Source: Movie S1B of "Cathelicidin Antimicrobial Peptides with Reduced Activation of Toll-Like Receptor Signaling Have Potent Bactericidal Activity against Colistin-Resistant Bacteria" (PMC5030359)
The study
The authors test natural and modified mammalian cathelicidin peptides for their effects on bacteria and on human cells, and use live imaging of Vibrio to look at how bacteria respond to one peptide, SMAP-29D.

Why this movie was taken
It is the conventional-antibiotic comparison for films of untreated and peptide-treated cells. Vibrio vulnificus (normally curved rods) are trapped in a CellASIC ONIX microfluidic plate (B04A) at 30°C, and medium with ampicillin, a β-lactam antibiotic, is flowed in to a final 100 µM. Olympus IX83 inverted microscope, 100x phase-contrast objective. Single panel; the frames shown are greyscale phase contrast. The caption also mentions green fluorescein-labelled SMAP-29D and blue DAPI-stained DNA, but this wording is repeated for all the movies and neither colour is seen in the frames shown. The dark squares and large blocks are not identified in the paper. A label reads "Magnification: 100 x"; no clock or scale bar is visible, and the frame interval is not given.

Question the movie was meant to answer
What, if anything, happens to individual bacteria after ampicillin flows in, and when in the movie?

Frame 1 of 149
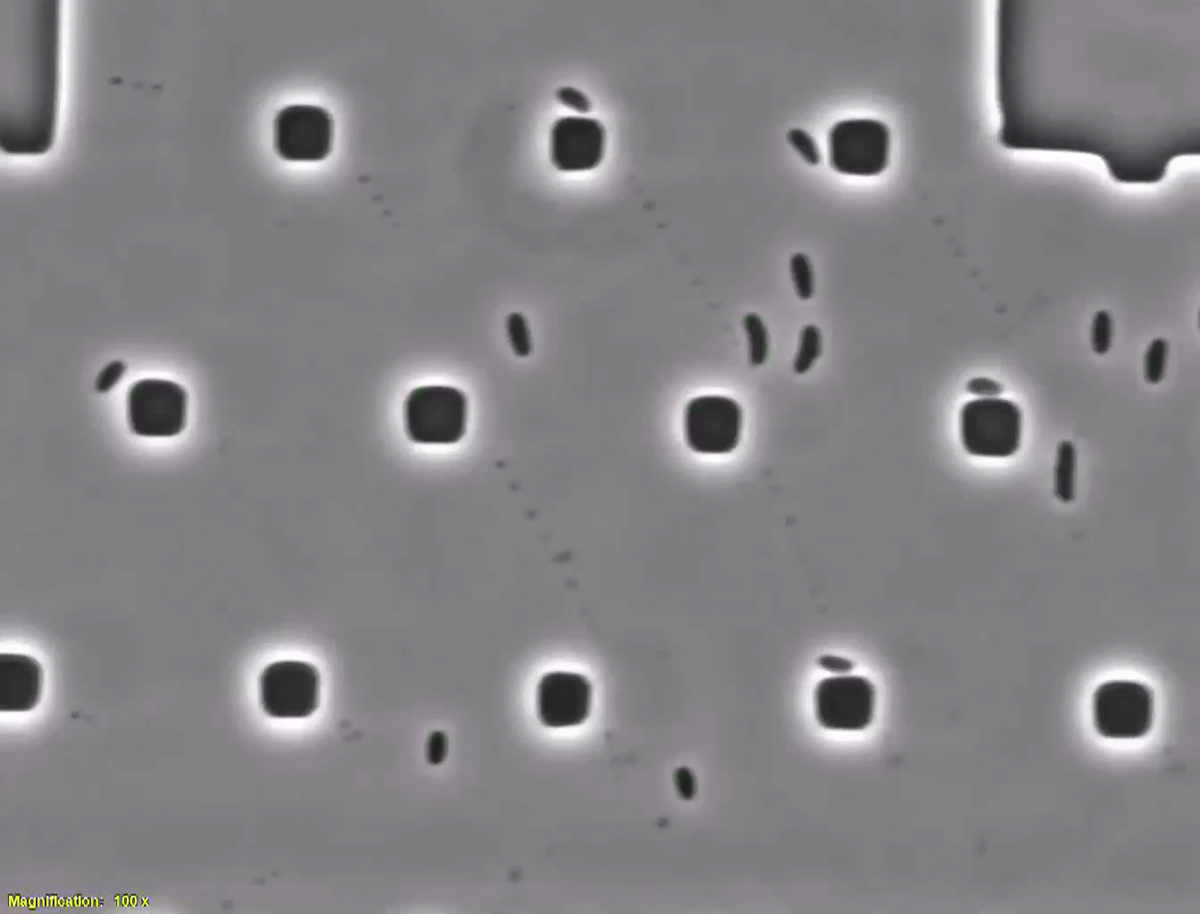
These Vibrio vulnificus cells are Gram-negative rods, each holding its shape with a thin peptidoglycan wall between inner and outer membranes. The wall bears the turgor pressure of the cytoplasm. To grow, a rod must keep cutting this mesh and inserting new strands, which penicillin-binding proteins (PBPs) crosslink; at mid-cell, the division machinery builds the septum that separates daughters. Ampicillin is known from other work to pass the outer membrane through porins and acylate PBPs, blocking crosslinking while wall cutting continues. Depending on which PBPs are hit, cells can filament, bulge, round into spheroplasts or burst. Since the damage depends on active wall synthesis, it should take growth time to appear, and cells may differ.

At the start, about fifteen cells lie singly or in loose groups, and all look intact: short, smooth, straight to gently curved rods, with no bulges or ghosts. Their phase-dark bodies indicate dense, retained cytoplasm. Cells beside the square structures look paler, probably from the neighbouring halo rather than lysis. Lengths vary, as expected for cells at different cycle stages; the longest may be nearing division, though no clear septum is visible. Nothing here shows whether ampicillin has arrived, so this serves as the morphological baseline.

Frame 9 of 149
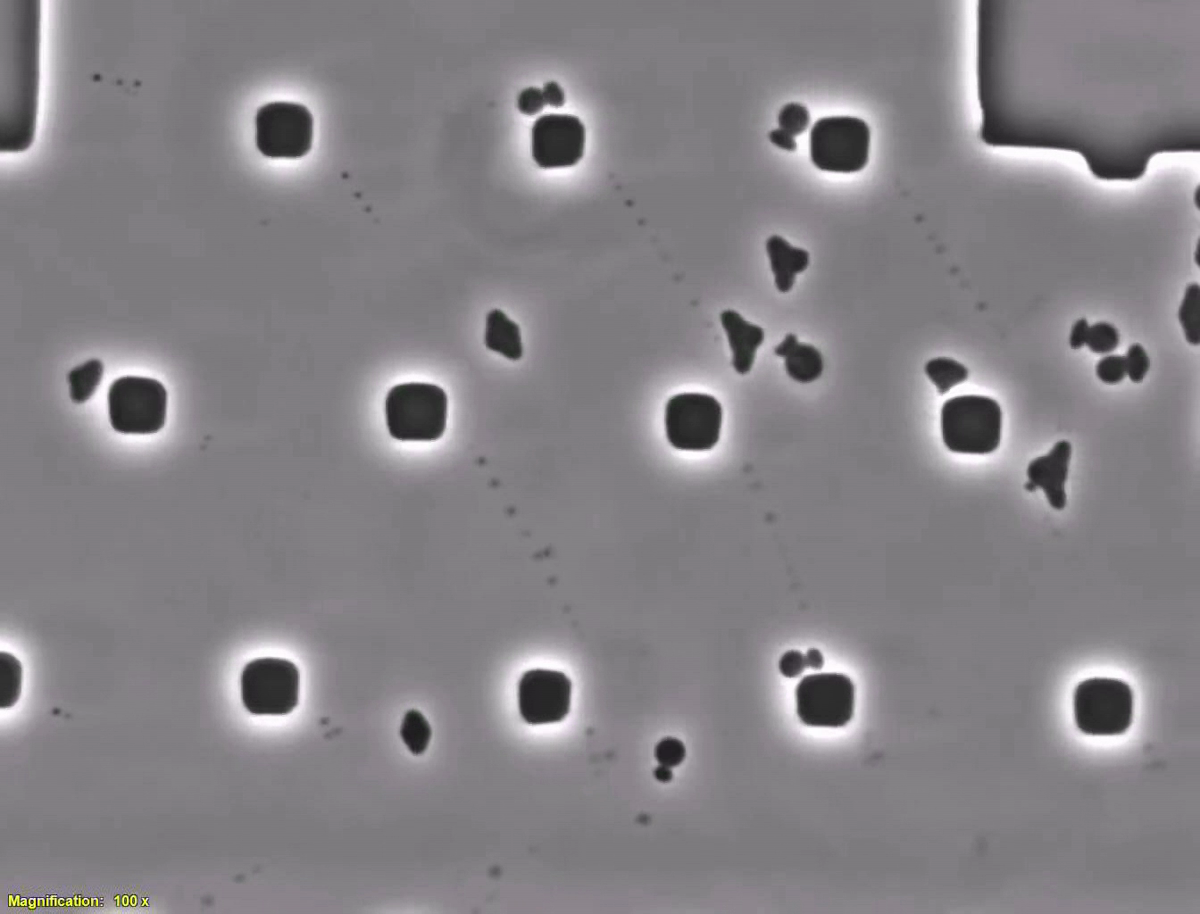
The cells' walls are now giving way locally, as expected if ampicillin is blocking PBP crosslinking while hydrolases keep cutting. Turgor then pushes the envelope out at the weak point. One cell of the central trio fails first, and its brief apparent return to a rod near frame 4 is more likely misordered frames than recovery. The long cell and the trio's other two swell more gradually from one side near mid-cell, becoming three-pointed while their poles keep their shape. By frame 9 every cell in clear view is deformed.

About half, including several beside the squares, have gone further: a round body sits against a shrunken rod remnant, a change that is abrupt in several cells between frames 6 and 9. Probably cytoplasm enclosed by membrane has squeezed through a wall gap. Mid-cell bulging suggests failure at septal synthesis sites, as β-lactams cause in E. coli. Both parts remain phase-dark, so most contents are retained: this is bulging, not yet lysis.

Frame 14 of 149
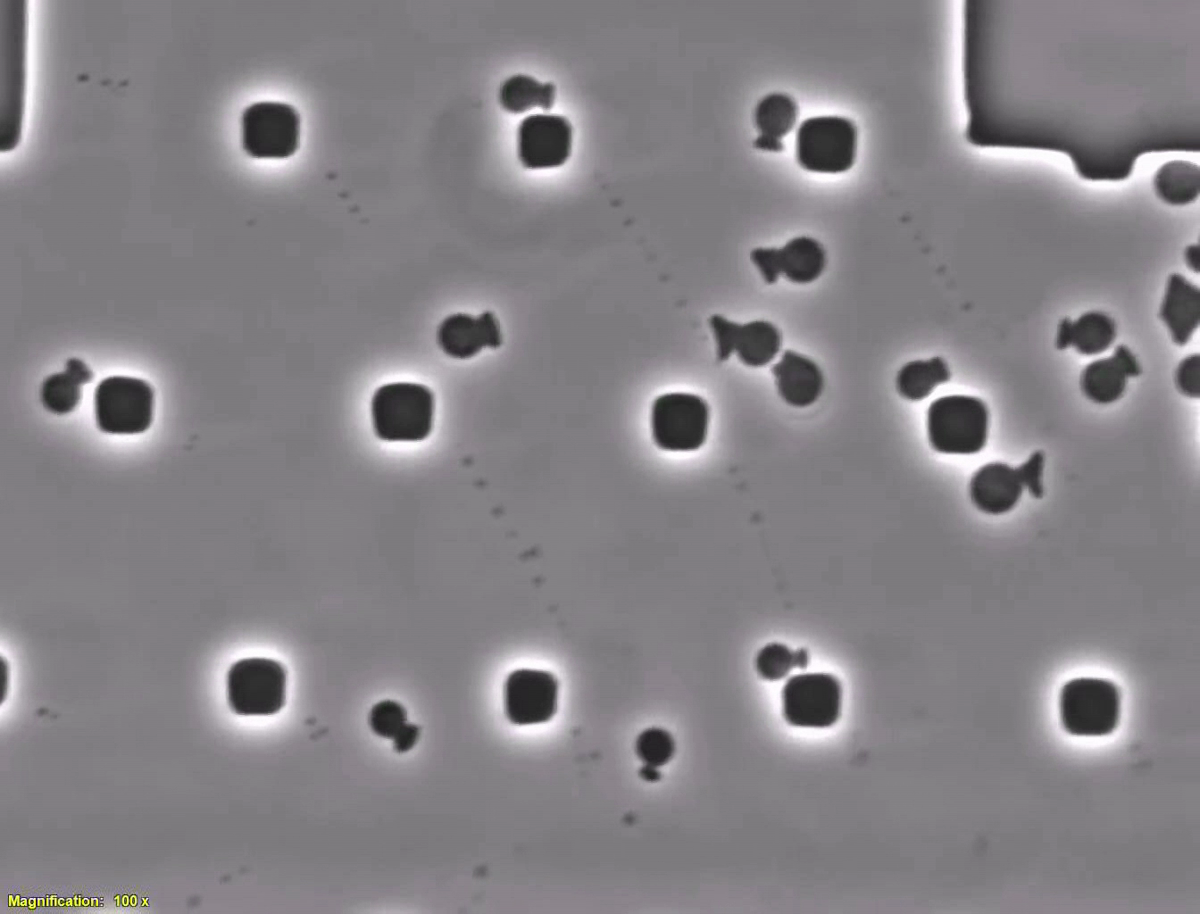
The remaining cells now breach their walls one after another, and the freed bodies then swell. The long cell changes between frames 9 and 10 from a three-pointed bulge into a sphere with a forked tail. The isolated cell and the trio's upper cell follow by frame 11, the trio's last by frame 12, along with the small diamond-shaped cell below. Only one cell, at the edge of view, still looks angular and unbreached. Slow bulging followed by an abrupt jump suggests that the weakened wall stretches until it tears and turgor drives the cytoplasm out.

The forked tails look like the old rod's two halves, hinged at the break, which supports failure near mid-cell. Afterwards each sphere enlarges more gradually while many tails shrink, so contents are still moving across. Larger spheres also turn paler, probably because water enters and dilutes the cytoplasm once no rigid wall resists it; slow leakage could contribute. None has visibly burst.

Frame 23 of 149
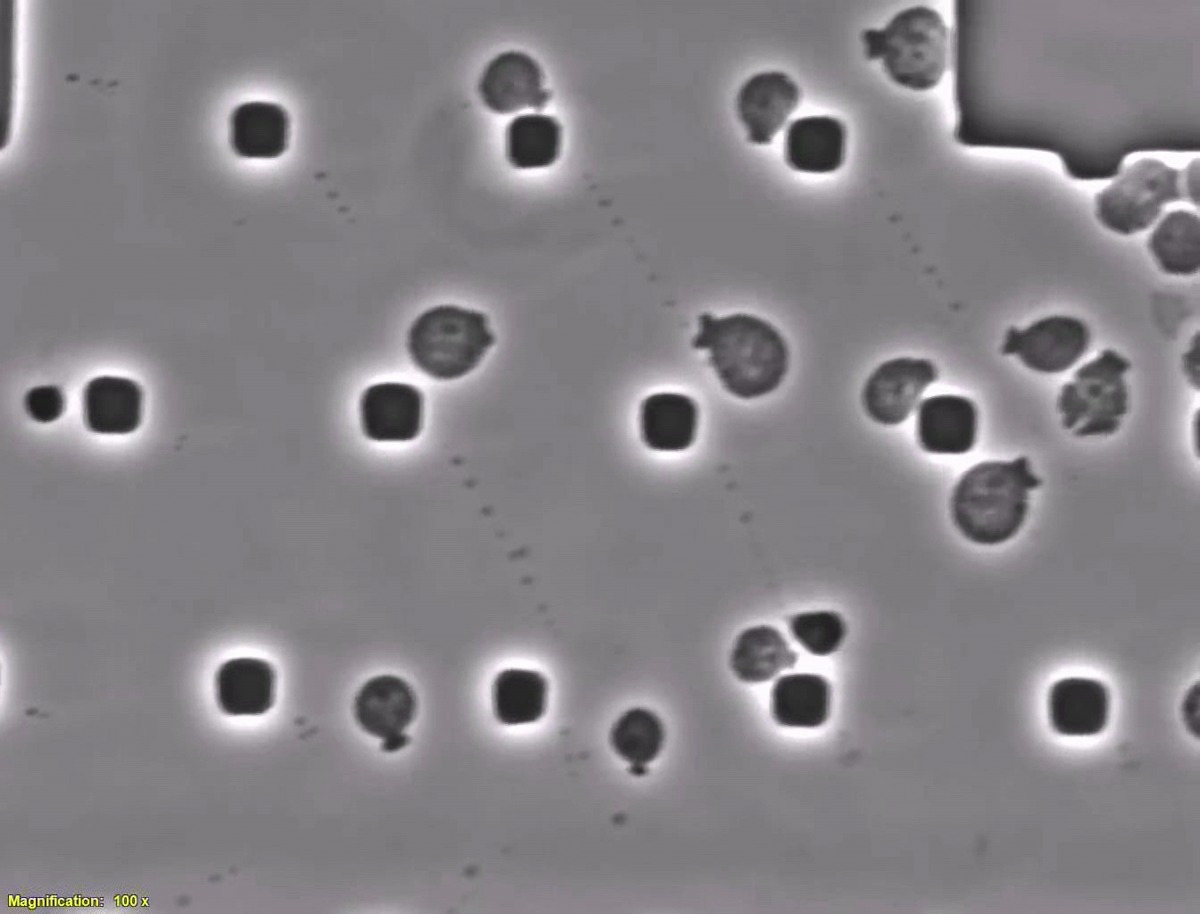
The freed bodies have become swelling, spheroplast-like cells, and by frame 23 three fates are visible. The long cell and the isolated one grow to roughly one and a half times their frame-14 diameter, while most tails shrink to stubs as their contents pass into the sphere. Water entry without a restraining wall probably drives this; spreading in the shallow trap could add to the width and paleness. The cytoplasm turns patchy with bright, vacuole-like spots from about frame 19, suggesting internal reorganization or invaginated membrane. The lower cell of the right-hand pair becomes ragged between frames 20 and 21, but its body stays phase-dark and is no smaller, so its contents have not escaped.

Two cells instead contract abruptly. The cell at the far-left square becomes small, dark and tailless between frames 14 and 15. A trio member breaks loose, lodges at a lower square by frame 21, then loses over a third of its projected area and darkens by frame 23. Probably each rounded up into a denser body, perhaps after its outer layers tore.

Only the angular cell at the edge of view clearly lyses, becoming a faint ghost between frames 17 and 19. The other trio member that leaves its place turns up at the block, still phase-dark, so it was displaced rather than lysed.

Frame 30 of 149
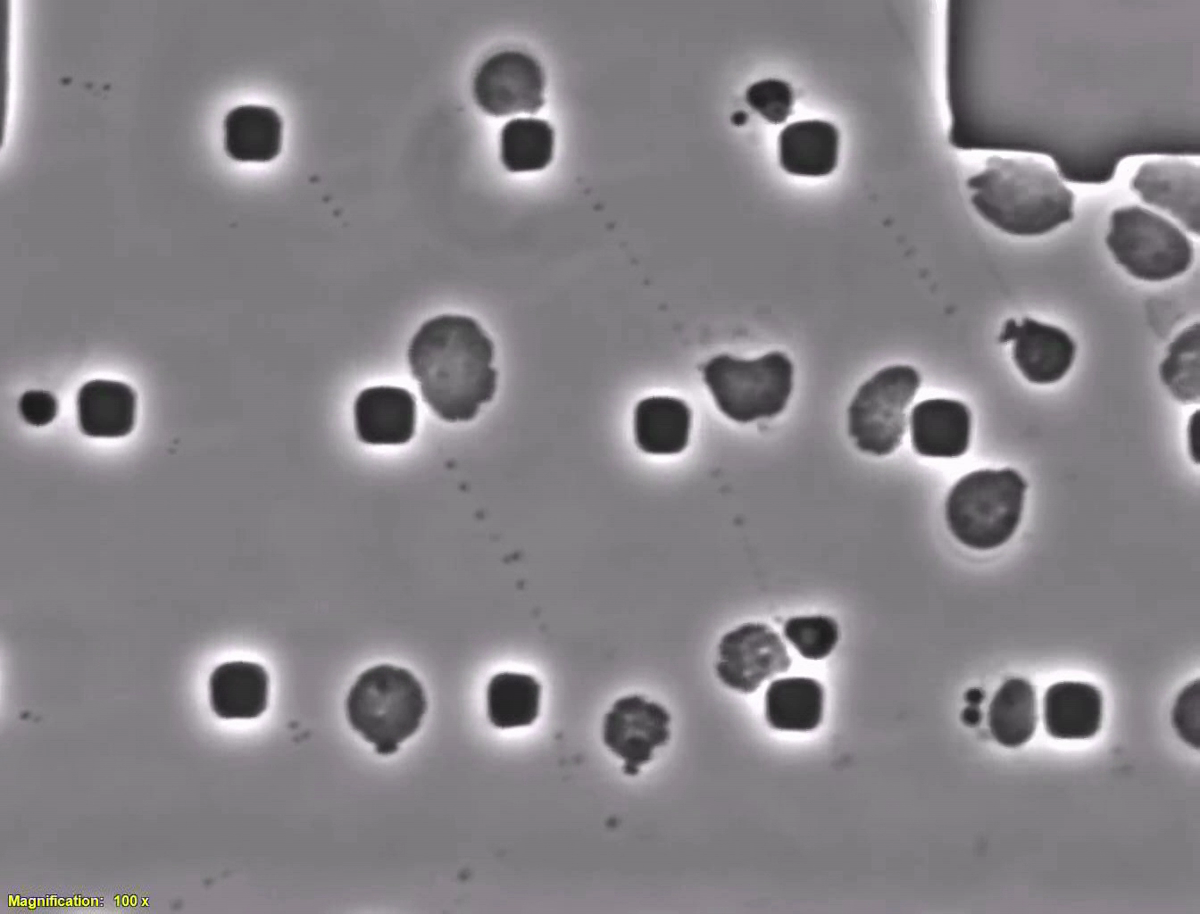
The spheroplast-like cells continue to diverge: some keep swelling with scalloped margins, while more now contract into smaller, darker, smoother bodies. The cell at the upper right-hand square collapses from frame 25, leaving a small dark vesicle beside it. One of the largest swells until frame 28, then by frame 29 is shrunken and notched, with faint debris where its edge had been. The upper member of the right-hand pair compacts over frames 27–29, and the long cell becomes smoother and darker by frame 28 with little loss of size.

Probably the outer membrane or wall remnant tears and periplasmic fluid escapes, leaving a denser protoplast; the loss of bright vacuole-like spots fits. Rounding into a thicker body would also darken it, and partial leakage with resealing is possible.

Ragged cells can follow the same course. The pair's ragged lower member stays phase-dark until frame 27, and a similar cell, probably the same one detached, lodges at a lower square by frame 28 and becomes smooth with two vesicles by frame 30. Scalloping at this stage therefore marks a strained or folded envelope rather than an emptied cell.

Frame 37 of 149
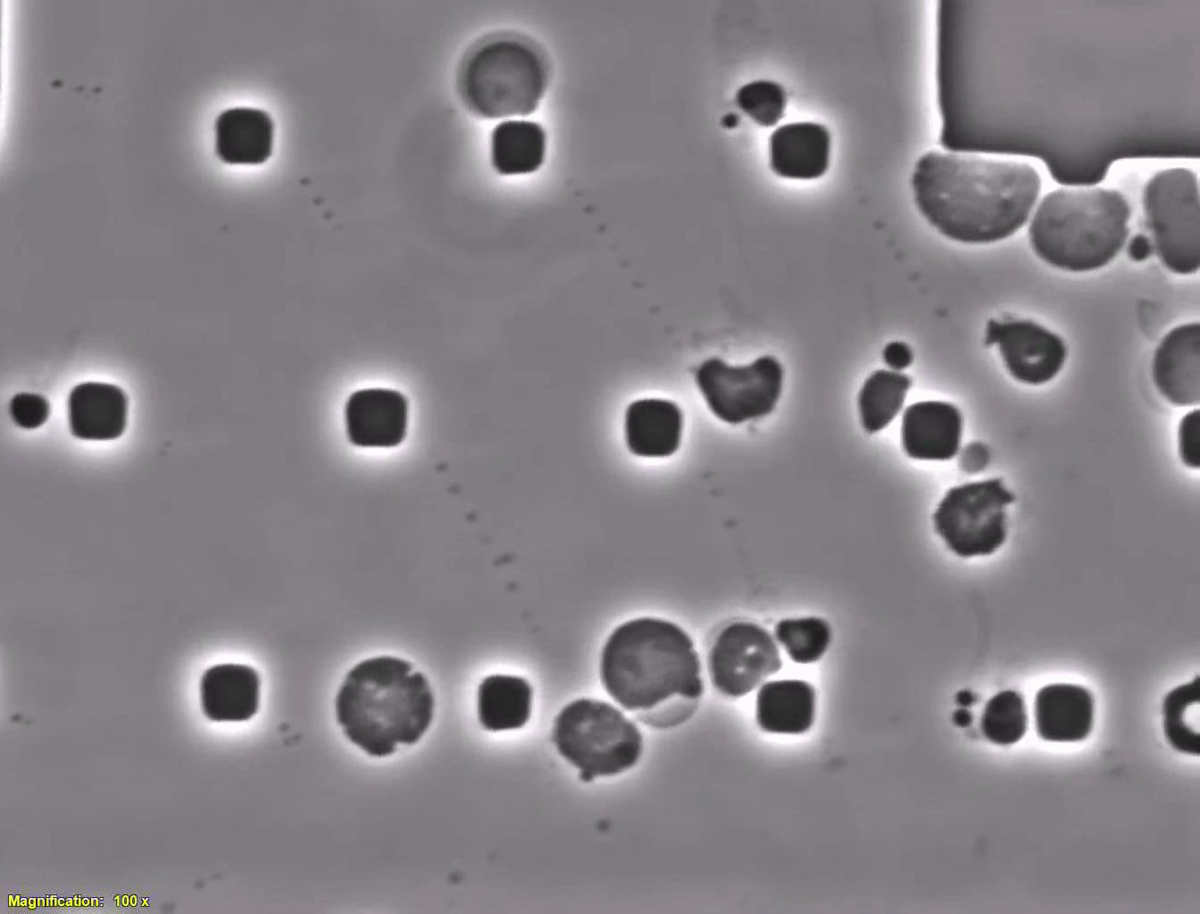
The outer envelope is now lifting away from the dense cell body in several spheroplasts. The upper cell on its square gains a pale rim around a smooth core by frames 36–37, and the ragged cell beside the lower square smooths inside a similar rim. The largest spheroplast detaches between frames 32 and 33; a matching sphere lodges in the lower cluster and holds a pale crescent-shaped compartment from frame 35. Most likely these pale spaces are swollen periplasm under outer membrane, with the protoplast rounding up inside; a phase halo would not make a lopsided pocket. In penicillin-treated V. cholerae, marker proteins show the periplasm gathered into one such compartment under a rounded outer membrane (PMC4401780). An outer layer this loosely held could tear off, which would fit the earlier contractions.

One scalloped cell breaks abruptly into three dark bodies by frame 31. The lower two rejoin by frame 33, so a membrane neck probably still linked them, leaving one vesicle separate. Contraction is not universal: the cells at the block enlarge, the lower-left sphere becomes more scalloped, and the small ragged cell swells. Most bodies remain phase-dark, so wholesale lysis is still not shown.

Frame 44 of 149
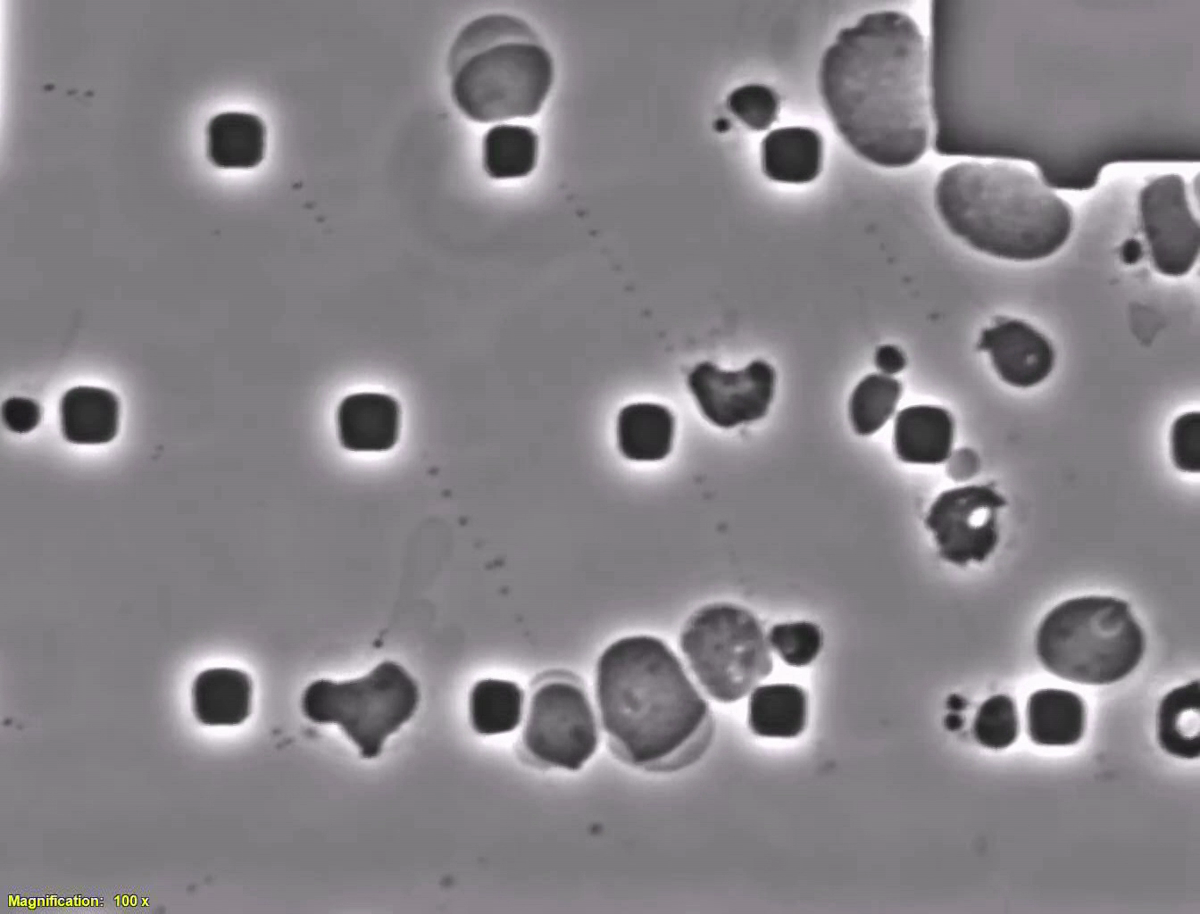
Outer-layer separation is spreading: a membrane-bound space is opening beside more of the dense cell bodies. In the cluster, the lower-left spheroplast loses its spots and scalloped edge, then shows a pale rim by frame 39 that widens into caps. The upper cell's even rim becomes a lopsided cap between frames 43 and 44, as its core settles against the square. A phase halo would not shift like this, so a protoplast moving inside swollen periplasm is the likelier reading.

The scalloped lower-left sphere takes the other course. Between frames 39 and 41 it contracts into a dark, lobed body, and a faint loop then lengthens away from it, probably shed or tethered envelope, consistent with outer-layer rupture.

The largest block cell bends around the corner without breaking, showing how little rigid wall remains. In the ragged cell, small bright spots give way to one large vacuole-like space, perhaps by fusion. The rimmed cell at the edge disappears by frame 43; a similar one near the lower-right square is probably the same cell, detached rather than lysed.

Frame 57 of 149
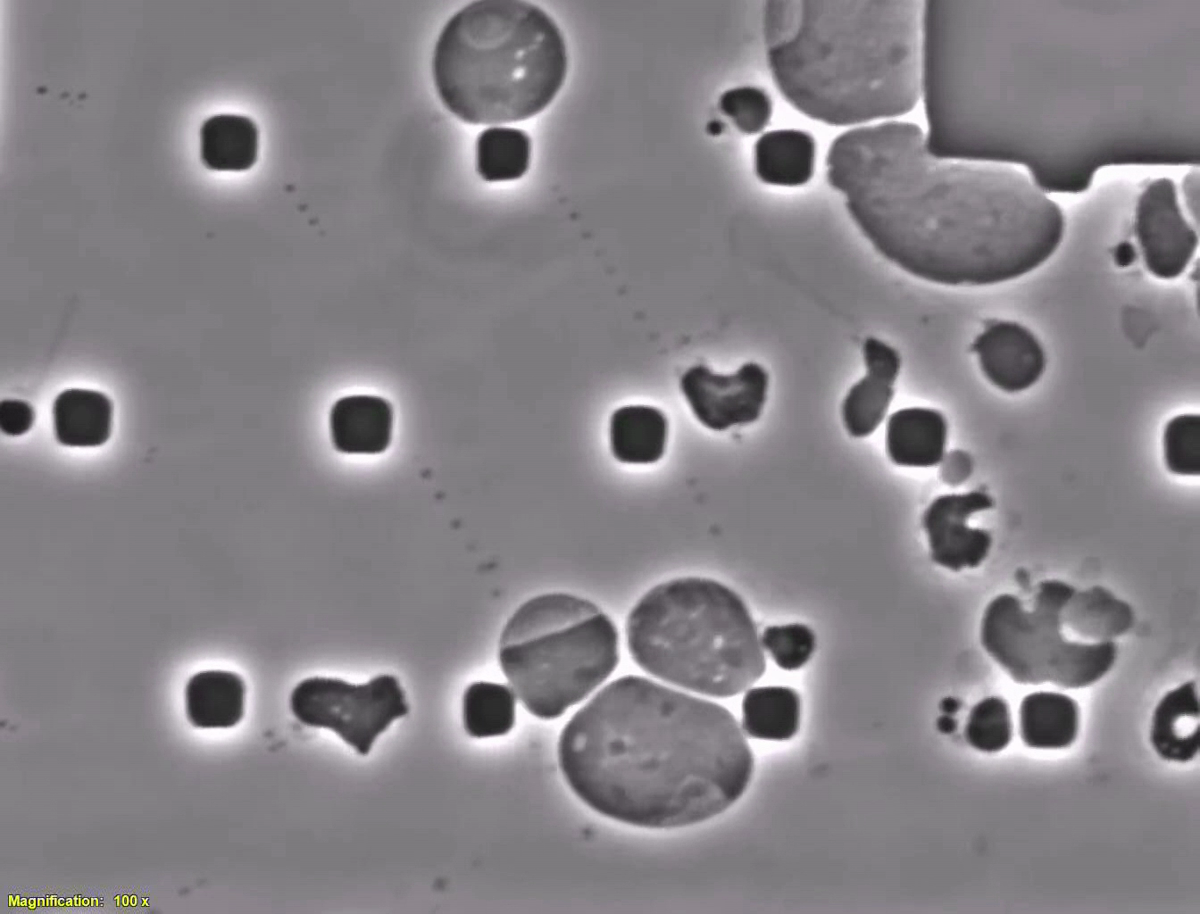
The protoplasts are now expanding back into the spaces beneath their outer membranes, so separation is not a one-way step towards contraction. The upper cell nearly fills its enlarged envelope by frame 51, and the largest cluster cell follows by frame 55. Each keeps only a small pale pocket, probably periplasm trapped by folding inner membrane. Whole cells are growing too: the upper cell's outline covers about 70% more area than at frame 44, and the lower block cell roughly doubles. Water uptake, continued growth and flattening in the shallow trap could all contribute. The left cluster cell instead keeps a wide cap with a sharp boundary.

The lower-right spheroplast fails differently: between frames 51 and 53 it becomes lobed, then curls into a C by frame 57 as its pale compartment protrudes. Probably its outer membrane tore. Because the compartment persists as a vesicle, it must be sealed by membrane, so open periplasm alone cannot explain it.

The ragged cell's vacuole opens outward by frame 51 while the surrounding cytoplasm stays dark, suggesting that the vacuole held fluid separated from the cytoplasm. At the right-hand square, the vesicle split off earlier rejoins its cell body by frame 57, through a remaining neck or by fusion.

